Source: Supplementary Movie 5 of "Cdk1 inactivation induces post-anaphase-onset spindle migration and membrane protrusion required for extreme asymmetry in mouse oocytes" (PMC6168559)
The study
The authors film living mouse oocytes in the first meiotic division (MI) at high time resolution, to study how the spindle, the chromosomes and the oocyte membrane behave around anaphase and formation of the polar body, and how cell-cycle regulators control this.

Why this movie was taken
It is a vehicle control. The inhibitors used in other experiments were dissolved in DMSO, so this oocyte, taken out of its follicle and stripped of surrounding cells, received DMSO only (0.2% in the methods). Green is SiR-Tubulin (microtubules, spindle); red is H2B-RFP (chromosomes); overlap looks yellow. Fluorescence is a maximum projection of a confocal stack (50 µm deep, 3.5 µm steps in the methods) merged with brightfield, which shows the whole oocyte. Single panel. The printed clock is hours:minutes, 00:00 to 07:50, one frame every 5 min; zero appears to be 6 h after germinal vesicle breakdown (entry into MI), but the legend is cut off there. No scale bar is seen in the frames supplied.

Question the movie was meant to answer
Does the outline of the oocyte membrane change during the recording, and if so, when and where relative to the spindle and chromosomes?

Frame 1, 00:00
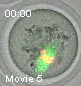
A mouse oocyte in meiosis I has to halve its chromosome number while keeping nearly all its cytoplasm. Microtubules, marked by SiR-Tubulin, organise a spindle without centrioles, and this aligns the bivalents (paired homologous chromosomes, marked by H2B-RFP). From other work, an actin network carries the spindle to the cortex, and Ran-GTP around the chromosomes remodels the cortical actomyosin there. The APC/C then destroys securin and cyclin B1, so separase frees the homologs while Cdk1 activity falls, and one set leaves in a small polar body. The membrane could therefore change shape because the spindle is close, because Cdk1 falls, or both. This DMSO oocyte gives the baseline timing and position for any such change.

The oocyte is now in prometaphase or metaphase I. It has a bipolar, barrel-shaped spindle with the chromosomes massed across its middle and no separated sets, so anaphase has not begun. A clump at one edge of the plate sits slightly apart, so alignment may be incomplete, though the projection could exaggerate this. The spindle is already off-centre, with one pole much nearer the cortex; it has probably begun migrating, or it assembled off-centre. The membrane is still smoothly round inside the zona pellucida, even beside the nearer pole, so cortical tension looks even all round.

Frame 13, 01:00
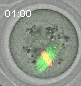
The oocyte spends this hour organising its bivalents rather than moving its spindle. The chromosome mass was broad and ragged, with individual chromosomes jutting out until about 30 min. In the last 20 min it narrows into a compact band across the spindle equator, and the clump that sat apart now lies in line with it. This fits prometaphase congression nearing completion: homologous kinetochores probably attach to opposite poles and come under tension, while Aurora B/C kinases release faulty attachments. A small turn of the spindle could make the plate look thinner in projection, but would not easily explain the loss of outliers. The homologs remain together, so separase is presumably still restrained and Cdk1 activity high.

The spindle tilts slightly but makes little net progress toward the cortex, so these frames do not yet show that its off-centre position came from migration. The membrane stays round, including beside the nearer pole: that proximity has not been enough to deform it while the oocyte remains before anaphase.

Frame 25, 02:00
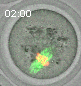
The oocyte stays in metaphase-like meiosis I while its spindle edges toward the cortex and begins to travel around the cell. The chromosomes move by about a twentieth of the oocyte's diameter, mostly sideways: they swing about 13° around the cell centre and gain only 1–2% of the diameter outward. The leading pole does come closer, losing roughly a third of its gap to the membrane, and the dim inner end of the spindle withdraws. In other work formin-2 and Arp2/3 actin drives such migration (PMC6959240). Granules on the far side also turn about 4° in the same sense, so part of the swing may be shared cytoplasmic movement.

The bivalents do not stay tight. Their plate thickens by about a third at 01:25–01:35, narrows again by 01:50 and thickens once more at 02:00, with clumps at both edges, so congression was not yet stable. They may be oscillating or correcting attachments, but tilt in depth would also widen the projected plate. No two sets separate, so this is not anaphase.

The membrane remains round beside the approaching pole.

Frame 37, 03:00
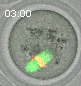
The oocyte keeps its metaphase I arrangement and its spindle becomes denser. The bivalents are thickest in the first ten minutes, narrow gradually by about 02:30, then hold a fairly steady width; a thinner plate at 02:55 is too brief to read as a lasting change. A small clump still juts from one edge at 03:00. The narrowing probably reflects more even tension between homologous kinetochores, though a more edge-on view would also thin the plate. The homologs stay together, so anaphase has not begun.

SiR-Tubulin brightens in both half-spindles. The half nearer the cortex remains denser, but the inner half gains at least as much. The summed signal hardly rises, so microtubules are probably being bundled or gathered into a more compact spindle rather than greatly increasing in number; a change in depth could contribute.

The chromosomes travel about 10° around the cell centre and only 2% of the diameter outward. The spindle turns by a similar 12°, so it keeps nearly the same angle to the nearby cortex as its leading pole slides along it. The membrane remains round: neither proximity nor a denser spindle is accompanied by deformation.

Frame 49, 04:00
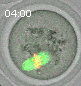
The oocyte remains in metaphase I and carries its spindle sideways around the cell without moving it measurably outward. The spindle swings about 11° and the chromosomes travel 7–8° around the cell centre, so the leading pole continues to slide along the cortex while its gap, and the chromosomes' distance from the centre, hardly change. Granules on the far side turn about 4° in the same sense, while the zona does not turn. Roughly half of the chromosomes' travel could therefore be a shared rotation of the inner cytoplasm; uneven actin-dependent forces may add the rest, but actin is not imaged.

The plate keeps nearly the same thickness throughout, although its edges look ragged in many frames. The outlying clump falls more nearly into line by about 03:30, but chromosome ends still protrude toward both half-spindles. Some bivalents probably continue adjusting kinetochore attachments under opposing pulls. The homologs stay together, so there is no sign of separase activation; Cdk1 activity is presumably still high, but neither is measured here.

The membrane stays round throughout, so a pole sitting close to the cortex for another hour still does not deform it.

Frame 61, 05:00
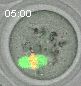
The oocyte is still in metaphase I and keeps reorienting its spindle. The spindle swings steadily by about 20° while keeping its length, so it now lies more obliquely to the cortex than before. The leading pole slides further along the cortex without closing the gap, while the inner pole swings outward. The chromosomes shift mostly sideways, but also outward by roughly 3% of the oocyte's diameter, so this hour may include slight migration. Uneven actin-dependent pushing or cytoplasmic flow could turn the spindle this way, though tilt in depth may add to it.

The bivalents narrow briefly toward 04:50, then look uneven again with a clump at the plate's inner edge, as in earlier reversals. They probably still shift under opposing kinetochore pulls, with separase presumably restrained. The homologs have not separated and the spindle has not elongated, so anaphase has not begun.

The membrane stays round even as the pole passes along new stretches of cortex, so neither its proximity nor its sliding visibly deforms the oocyte at this stage.

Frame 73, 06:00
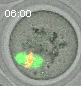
The oocyte holds metaphase I for another hour while its spindle travels along the cortex. The chromosomes move about 11° around the oocyte's centre and 1–2% of its diameter outward, and the spindle turns by about 18°, so it comes to lie slightly more parallel to the nearby cortex. The leading pole's gap does not change measurably. Granules on the far side turn only 3–4° in the same sense and the zona does not turn, so rotation of the whole cell cannot account for all of the movement, though a slow shared rotation of the inner cytoplasm contributes. Granules behind the inner pole shift further, after the spindle. Local flow or actin-dependent pushing probably moves them together, though actin is not imaged.

The bivalents form their narrowest plate at about 05:10–05:30, then become thicker again from 05:40 with ends jutting into both half-spindles. The plate turns with the spindle, so homologous kinetochores probably remain under opposing pulls. The spindle keeps its length and the homologs stay together: anaphase has not begun.

The membrane remains round beside the moving pole, so an hour more of close proximity still does not deform it before anaphase.

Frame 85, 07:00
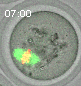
The oocyte remains in metaphase I, and its spindle keeps travelling along the cortex rather than toward it. The chromosomes move roughly 14° around the cell centre while the spindle turns by about 10°. The leading pole reaches new cortex, but its gap barely changes and the chromosomes gain no more than about 1% of the oocyte's diameter outward. Granules near the inner pole and the adjacent cortex shift in the same sense, much further than those on the far side, supporting the idea that local cytoplasmic flow or actin-dependent force carries the spindle.

The bivalents begin to spread soon after 06:10 and reach their broadest, about 30% thicker, near 06:30. They narrow partly by 06:40 and then form a broad, blocky mass again, with one clump beyond the spindle's inward-facing edge. The spindle also looks slightly shorter. Tilt in depth could explain both; alternatively, homologs may be stretching or readjusting under kinetochore tension. Earlier broadening reversed, and with no gap between two sets or spindle elongation, anaphase is not visible.

The membrane stays round, extending the evidence that a nearby pole alone does not deform it in metaphase.

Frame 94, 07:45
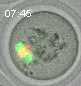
The oocyte still holds metaphase I, and its spindle now turns more nearly parallel to the cortex as it travels around the cell. The chromosomes move another 16° around the centre with no outward gain, but the spindle turns about 30°. Its leading pole backs away, roughly doubling its gap, so this is not progress toward polar-body formation. Far-side granules now hardly turn, so the swing belongs mainly to the spindle and its surroundings; uneven actin-dependent force or local flow could cause it.

The spindle shortens in projection and the SiR-Tubulin area shrinks, probably partly through tilt in depth. The bivalents fill more of its length, and the inward-facing clump grows, extending beyond the microtubules. Poorly aligned bivalents could be sustaining the spindle assembly checkpoint, but in other work meiosis I oocytes respond only weakly to a few misaligned chromosomes (PMC3898714), so the clump alone need not explain the arrest. If zero is 6 h after breakdown, anaphase is late: another DMSO oocyte in this study enters it at about 7.5 h.

The homologs stay together and the membrane stays round, so this control has not yet shown a cortical change or its anaphase timing.

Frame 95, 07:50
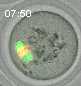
The oocyte ends the recording still in metaphase I. Over these five minutes the spindle and bivalents shift by about 1% of the cell's diameter. That step is too small to judge alone, but it continues the direction and pace of the preceding 45 minutes, so the slow travel has probably not stopped. The bivalents remain one broad mass with no gap between homologs, the inward-facing clump still extends beyond the SiR-Tubulin, and the membrane stays round beside the spindle.

Across 7 h 50 min, this DMSO oocyte therefore shows no membrane deformation, although its spindle stayed off-centre and slid along the cortex. Neither vehicle nor spindle proximity at this distance was enough to change the outline. Cdk1 activity probably stayed high, keeping separase inhibited and the cortex in its metaphase state, but neither is measured.

The missing anaphase could be a delay or a deliberate arrest; the cut-off legend leaves this unknown. An untreated oocyte in the same study also stays in metaphase and keeps its outline for nearly 8 h, so DMSO is not needed for this behaviour. Without anaphase, the movie cannot show how shape changes when Cdk1 falls.

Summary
In meiosis I, microtubules align the bivalents. From other work, actin carries the spindle outward, then APC/C activity separates the homologs and lowers Cdk1 before a small polar body forms. This DMSO oocyte showed only the stage before that switch. At 00:00 it had a bipolar, off-centre spindle with ragged bivalents at its equator. They tightened into a plate by 01:00, widened and narrowed again until about 02:30, held a fairly steady width, were narrowest at 04:50–05:30 and broadened after 06:10. SiR-Tubulin became denser gradually from about 02:15 to 05:30, probably more by compaction than by gain, since its summed signal rose little.

Small outward steps took the chromosomes from about 20% to 29% of the oocyte's diameter from its centre, nearly all by 05:30, so some migration occurred. The leading pole came closest between about 01:00 and 03:30. Meanwhile the chromosomes travelled nearly a quarter-turn around the cell. Between 07:00 and 07:50 the spindle turned more parallel to the cortex, shortened in projection, and its leading pole backed away. The homologs remained together and no polar body formed by 07:50.

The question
The oocyte's outline did not visibly change: it stayed round to within about 1% of its diameter from 00:00 to 07:50, including beside the leading pole at 05:00 and 07:00, when it lay close to the cortex. Passing microtubules or chromosomes left no visible lasting flattening or bulge behind them. An untreated oocyte in the same study also kept its shape in metaphase for nearly 8 h, whereas another DMSO oocyte bulged over its leading chromosomes within 5–10 min of their first spreading apart. That comparison fits a change tied to anaphase rather than to proximity.

The answer from this movie is partial. It is clear for metaphase I at this spindle distance under DMSO, but there is no anaphase here, so it cannot itself show whether, when or where the membrane changes as Cdk1 falls. The brightfield outline could also miss small changes or those above or below its focus. Whether this arrest was intended is unknown.

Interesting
1. The spindle turned by roughly 115° while its chromosomes travelled nearly 90° around the cell. Far-side granules turned about 25° in the same sense and the zona did not, so slow rotation of the inner cytoplasm explains only part. Biased local flow or uneven actin forces could drive the rest. The untreated oocyte's spindle also swung by over 100°. I am confident of the movement, not the cause. Track actin and granules in 3D, and disrupt Arp2/3 or formins acutely.

2. The brightly labelled spindle kept a projected length of about 43–47% of the oocyte's diameter until after 06:00, then fell to a third, mostly after 07:00; only its dim inner end faded earlier. It may have tilted or lost length during prolonged metaphase; broader bivalents at the same time make tilt a likely contributor. Measure pole-to-pole length in 3D with pole markers and a different microtubule label.

3. The bivalents repeatedly lost tight alignment, and a clump lay beyond the microtubules late on. Unstable kinetochore attachments may have kept the checkpoint active, but tilt could mimic part of this, and in other work meiosis I oocytes respond only weakly to a few misaligned chromosomes (PMC3898714), so confidence is low. Image kinetochores with Mad2 and securin reporters, then inhibit Mps1: anaphase would support checkpoint arrest, whereas continued arrest would point to another block on the APC/C or Cdk1 loss.

